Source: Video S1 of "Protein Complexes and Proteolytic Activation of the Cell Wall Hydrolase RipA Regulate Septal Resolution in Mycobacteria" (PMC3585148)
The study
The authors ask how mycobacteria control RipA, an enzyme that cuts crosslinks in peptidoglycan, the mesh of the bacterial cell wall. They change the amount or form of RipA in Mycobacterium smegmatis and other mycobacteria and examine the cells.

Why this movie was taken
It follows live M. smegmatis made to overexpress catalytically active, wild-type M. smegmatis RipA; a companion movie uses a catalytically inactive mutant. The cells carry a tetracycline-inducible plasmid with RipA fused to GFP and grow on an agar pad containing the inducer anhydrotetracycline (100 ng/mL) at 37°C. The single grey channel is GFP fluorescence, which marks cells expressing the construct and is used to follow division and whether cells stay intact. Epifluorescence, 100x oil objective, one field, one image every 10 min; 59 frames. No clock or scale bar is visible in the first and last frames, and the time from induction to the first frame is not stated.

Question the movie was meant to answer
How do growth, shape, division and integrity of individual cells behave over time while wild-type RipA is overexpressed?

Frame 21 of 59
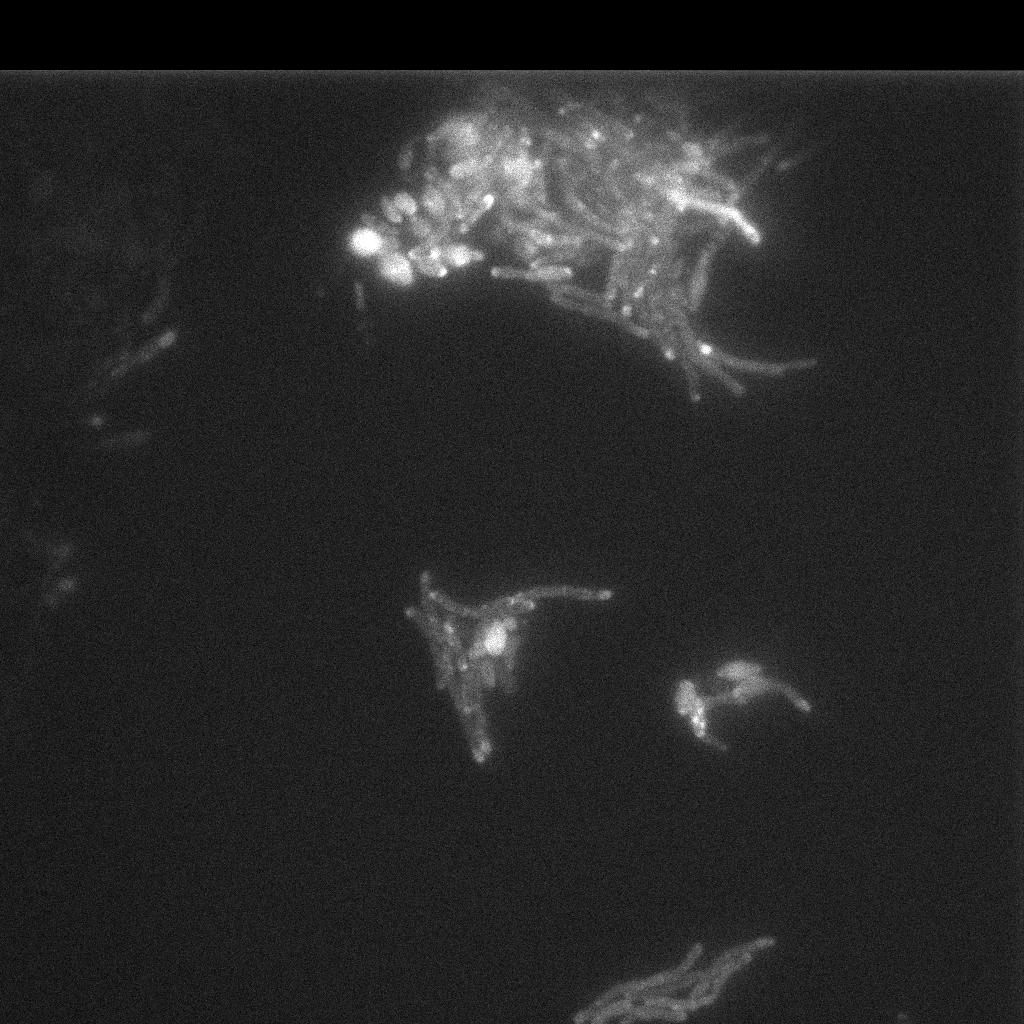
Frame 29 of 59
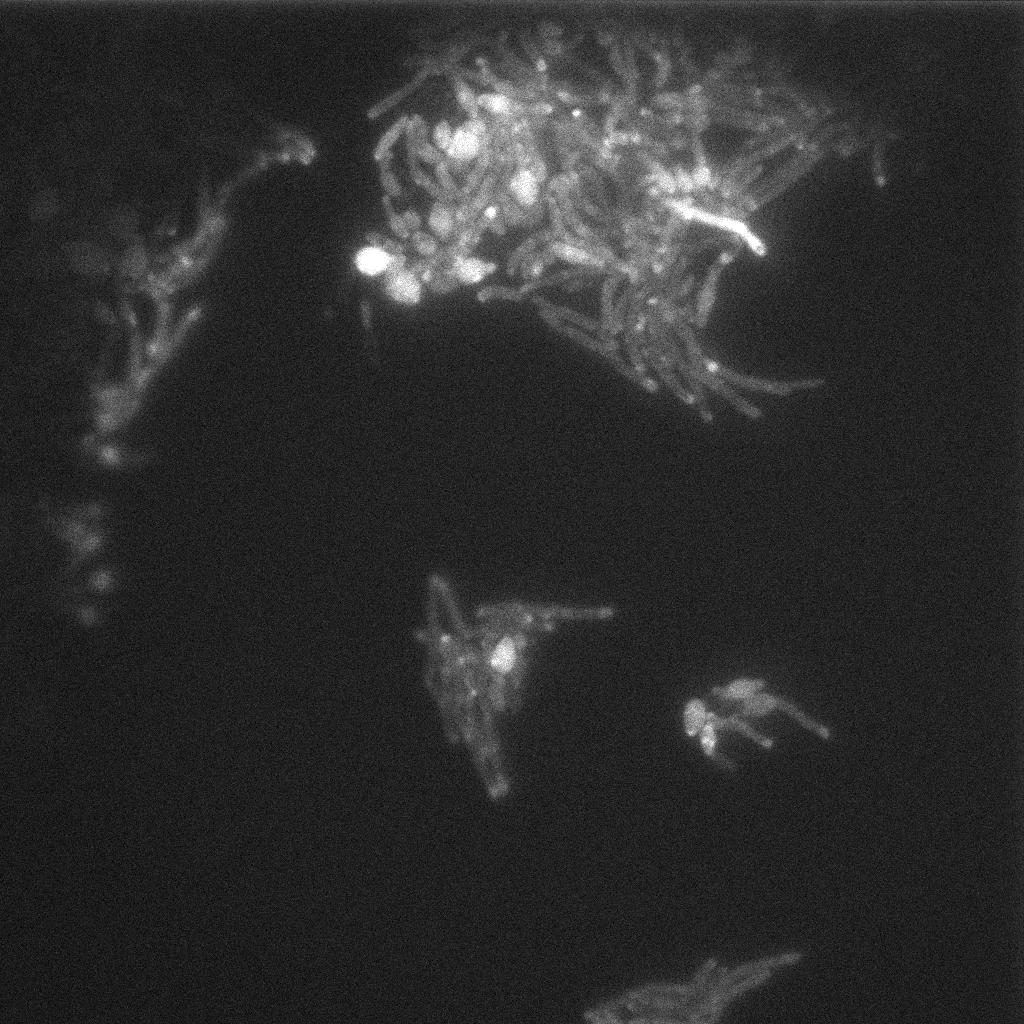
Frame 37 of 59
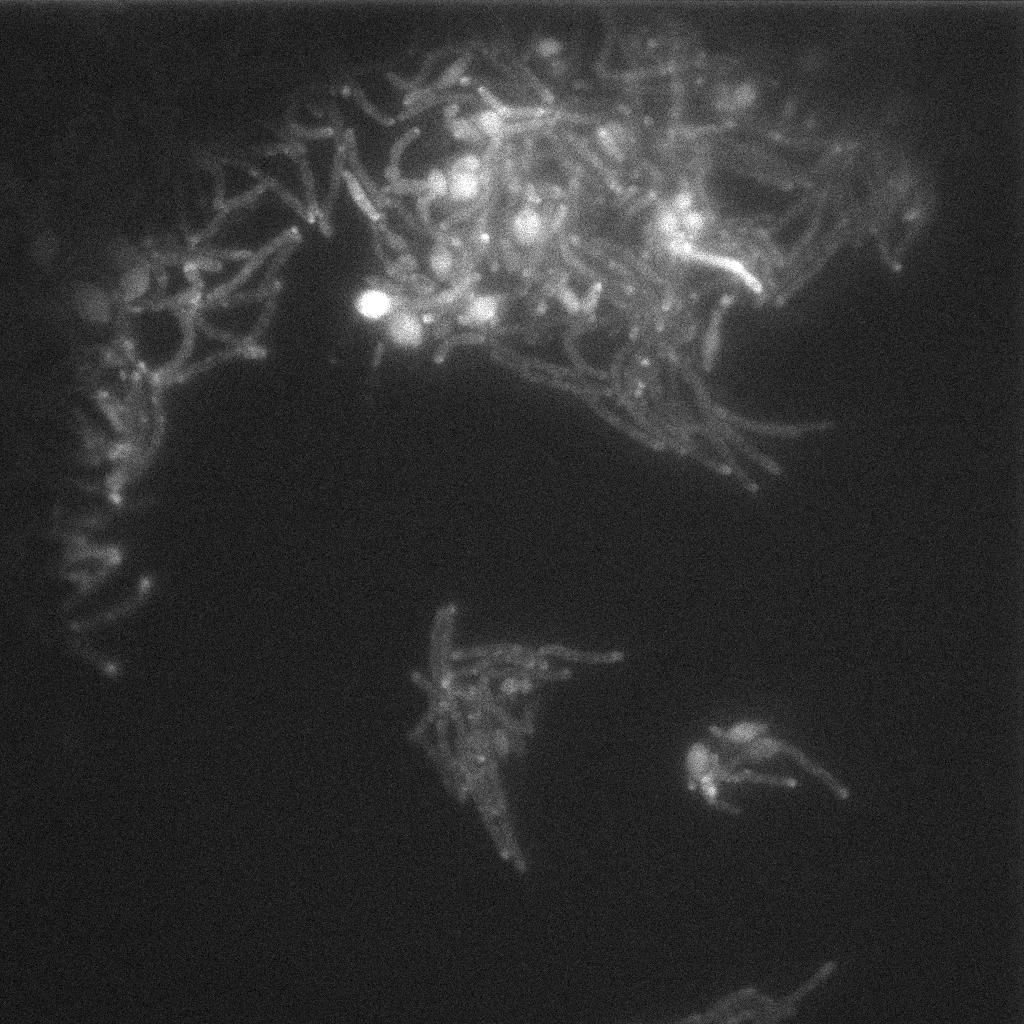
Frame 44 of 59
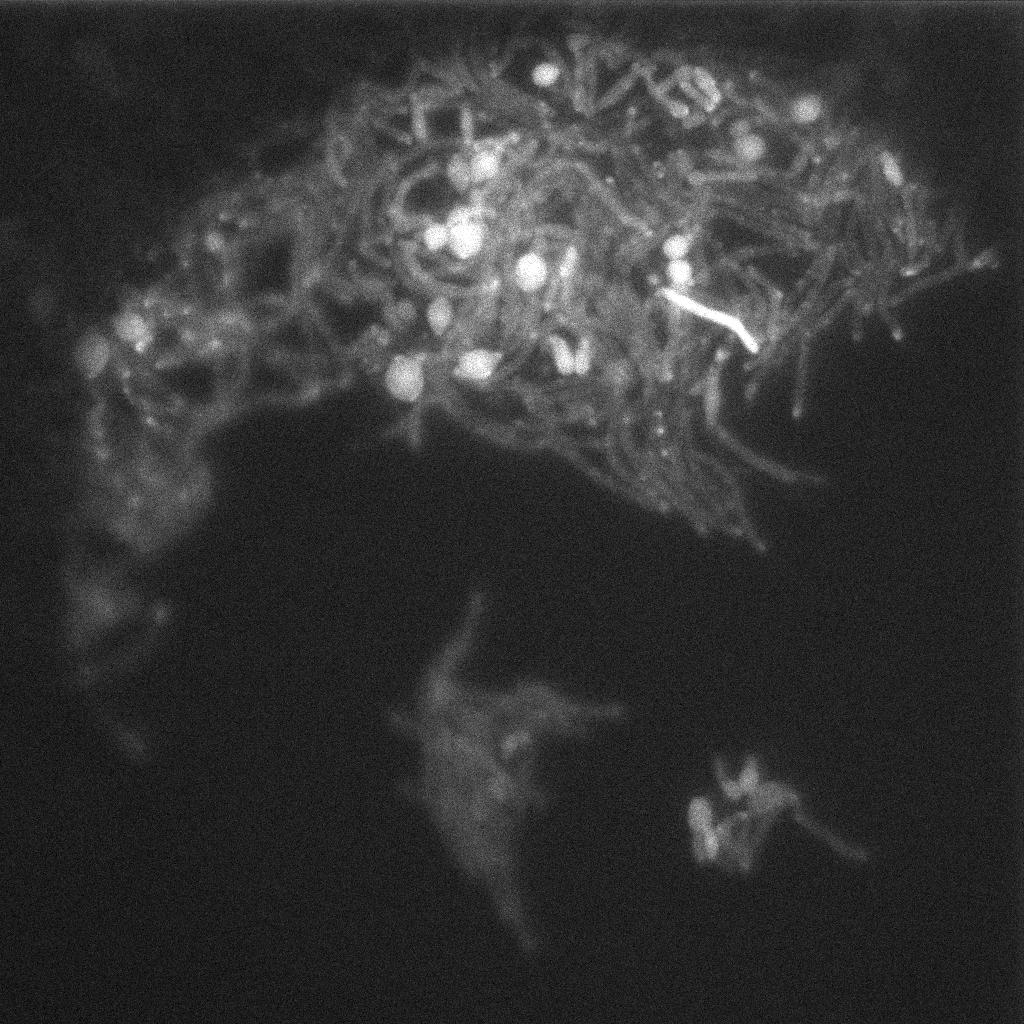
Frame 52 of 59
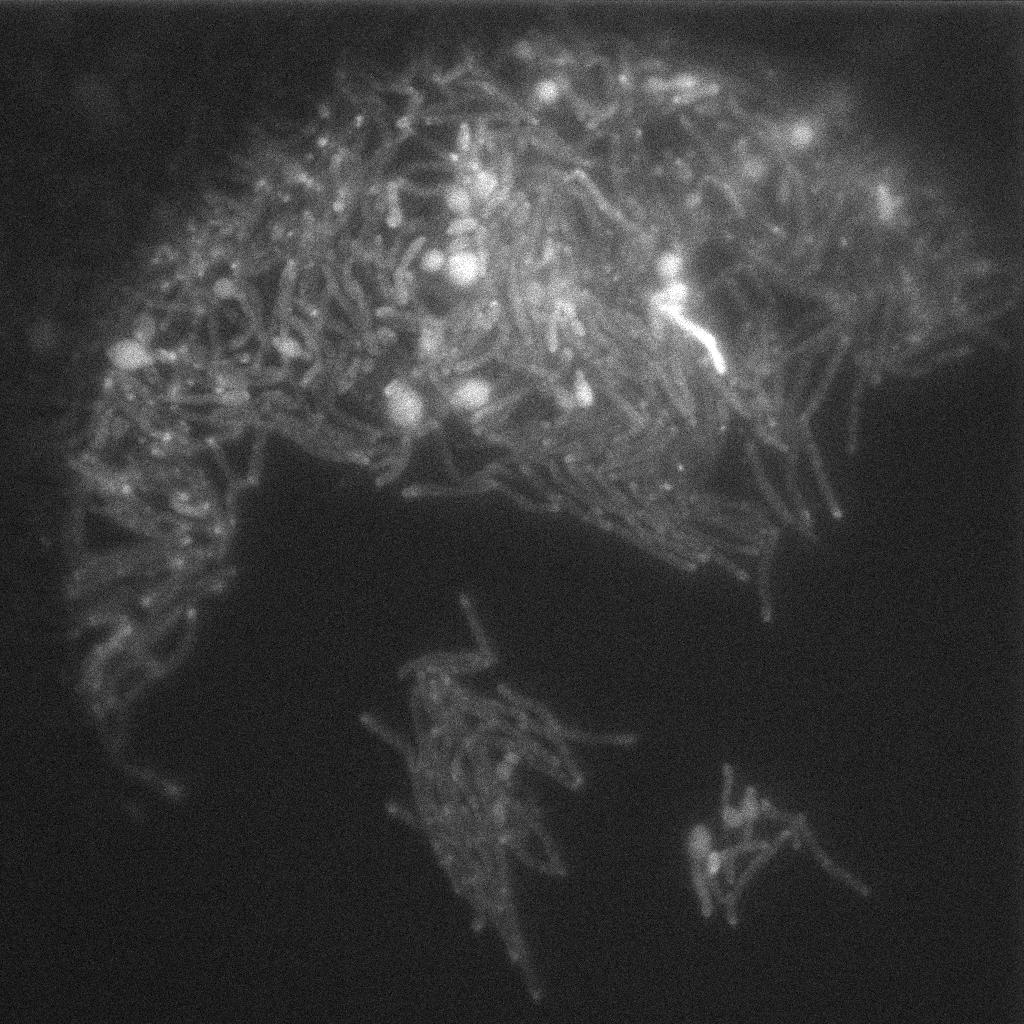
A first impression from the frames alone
Swollen cells reach a near-constant size for hours, then fail without visible further inflation. Seen: after rounding, the edge cell (frames 19-40), centre body (about 39-50) and paired bodies (39-59) look nearly constant in diameter, and the first two lose signal with no obvious swelling beforehand. Established: turgor would be expected to keep stretching a wall that is steadily cut. Inference: swelling may self-limit through lower turgor, arrested wall cutting or a residual load-bearing layer, so rupture may be a rare local defect and not the end of progressive stretching.

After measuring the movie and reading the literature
Some swollen mycobacteria keep widening, others pause first
Of five named cells that rounded up while making too much of the wall-cutting enzyme RipA, three kept widening throughout the hours in which they were said to be constant, while two held their size for about 100 to 140 minutes before losing their fluorescence.

The decisive tests were not available: no inducer washout, osmotic shock or wall stain, and only three losses for any hazard. What follows is about size and signal; cause is untested.

M. smegmatis making too much active RipA rounds up, and some cells later lose their GFP. The first reader proposed that spheres reach a near-constant size for hours and then fail without further inflation, so that swelling limits itself.

Of the five named bodies, three do not fit. Both bodies beside the bright rod widened from about 22-23 to 28-29 px over frames 38-59, while the rod next to them, measured at the same kind of local half level, barely changed. The centre body widened from 31.3 to 35.7 px over frames 39-50, but the rod and a thin cell also appeared to widen then, so about a quarter to a third of that may be measurement drift. With a fixed-level rod correction its growth in that window is no longer secure.

Two of five fit in part. The large neighbour grew until about frame 43, then stayed near 38 px for 140 min. The edge cell was flat for its last 100 min, though that stretch is too noisy to exclude its earlier slow growth. Thus two of the three losses followed a flat stretch and one followed growth. None showed a sudden expansion, at one image per 10 min. In the inactive-mutant movie both bulges followed widened up to loss.

The edge cell dimmed over 30-40 min and contracted, and both mutant bulges narrowed at loss. I infer a stretched wall and remaining turgor there; the other two losses gave no such sign. My preferred account, about 50%, is slow expansion at differing rates ended by local failure. A size limit in some cells (25%) and crowding (15%) remain open, and the neighbour's plateau is the best evidence for either.

All three losses came at large size (chance 0.027), but bodies were hand-picked, size rises with time, and a smaller cell was lost too.

One further cell lost 42% of its signal and regained it: a possible resealed leak, but a single case with focus or tilt not excluded.

The source paper reports spheres and lysis and shows this edge cell before and after in Fig 1D; Figs 1, 4, 5, 6 and S9 give no size kinetics. The nearest opened paper is on M. smegmatis lacking L,D-transpeptidases, which blebs progressively under turgor. What remains new is small.

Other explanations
- Self-limited size in some cells: 25%. For: B's 140-min plateau, which survives focus adjustment, A's flat last 100 min, F and E2. Against: C and both paired bodies. Lower turgor, arrested cutting and a residual layer cannot be told apart.
- Crowding or the pad/coverslip gap capping the visible width: 15%. B sits among growing neighbours; height is not imaged. Untested.
- Measurement drift: explains part of C (39-50) but not the pair over 38-59 or A and B before f40, where the control rod is flat (fixed level 0.001, -0.081 to 0.085; local level -0.029, -0.091 to 0.026).
- Loss as a focus or bleaching artefact: unlikely for A and B (reference bodies stable); not excluded for C, under overlying cells.
- Constant versus rising hazard: not decidable with 3 losses.

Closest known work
- PMC3585148 (source, opened): same cells, spheres and lysis; no size kinetics in what I read.
- PMC6231781 (opened, passages), the nearest: M. smegmatis lacking L,D-transpeptidases loses rod shape progressively into blebs that high osmolarity prevents, with cell width followed over lineages. Same: turgor-driven progressive widening of a weakened mycobacterial wall. Differs: missing crosslinks, not RipA excess.
- PMC8372035 (opened, passages): E. coli beta-lactam bulges swell over minutes and lyse at a modelled yield stress. Differs: species and time scale.
- PMC4401780 (opened, passages): V. cholerae makes viable non-dividing spheres that depend on endopeptidases. Differs: trigger and survival.
- PMC8055701 (not opened, search abstract): membrane damage and outflow of contents.

Left as new: only size-versus-time values for a few RipA spheres, including one 140-min plateau.

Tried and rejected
- An earlier wording that swollen cells mostly keep swelling before they burst was withdrawn: only 1 of the 3 losses here was growing in its final stretch.
- Fixed-level rod width as a focus control failed (false widening); rod haze and contact with the lower paired body are likely causes. Repeated at the local half level.
- Adjusting for the fixed-level rod: pair upper 0.345 (0.263-0.401), lower 0.248 (0.171-0.298), C over 33-51 0.481 (0.397-0.578), all still positive; C over 39-50 not. Adjusting for edge width of other bodies: C over 39-50 0.386 (0.287-0.584).
- First disc fit unstable for touching bodies; ray tracking of the lower paired body jumped to the rod, redone.
- Automated blob census had merges and identity swaps; no hazard curve fitted.
- S2 event 1 f25 p90 width (23.1 px, median 14.0) and event 2 f92 not used. Widths of S2 event 1 stay near 17 px after loss.
- Literature searches found no paper on sphere size up to lysis under RipA excess; openly licensed titles and abstracts only.

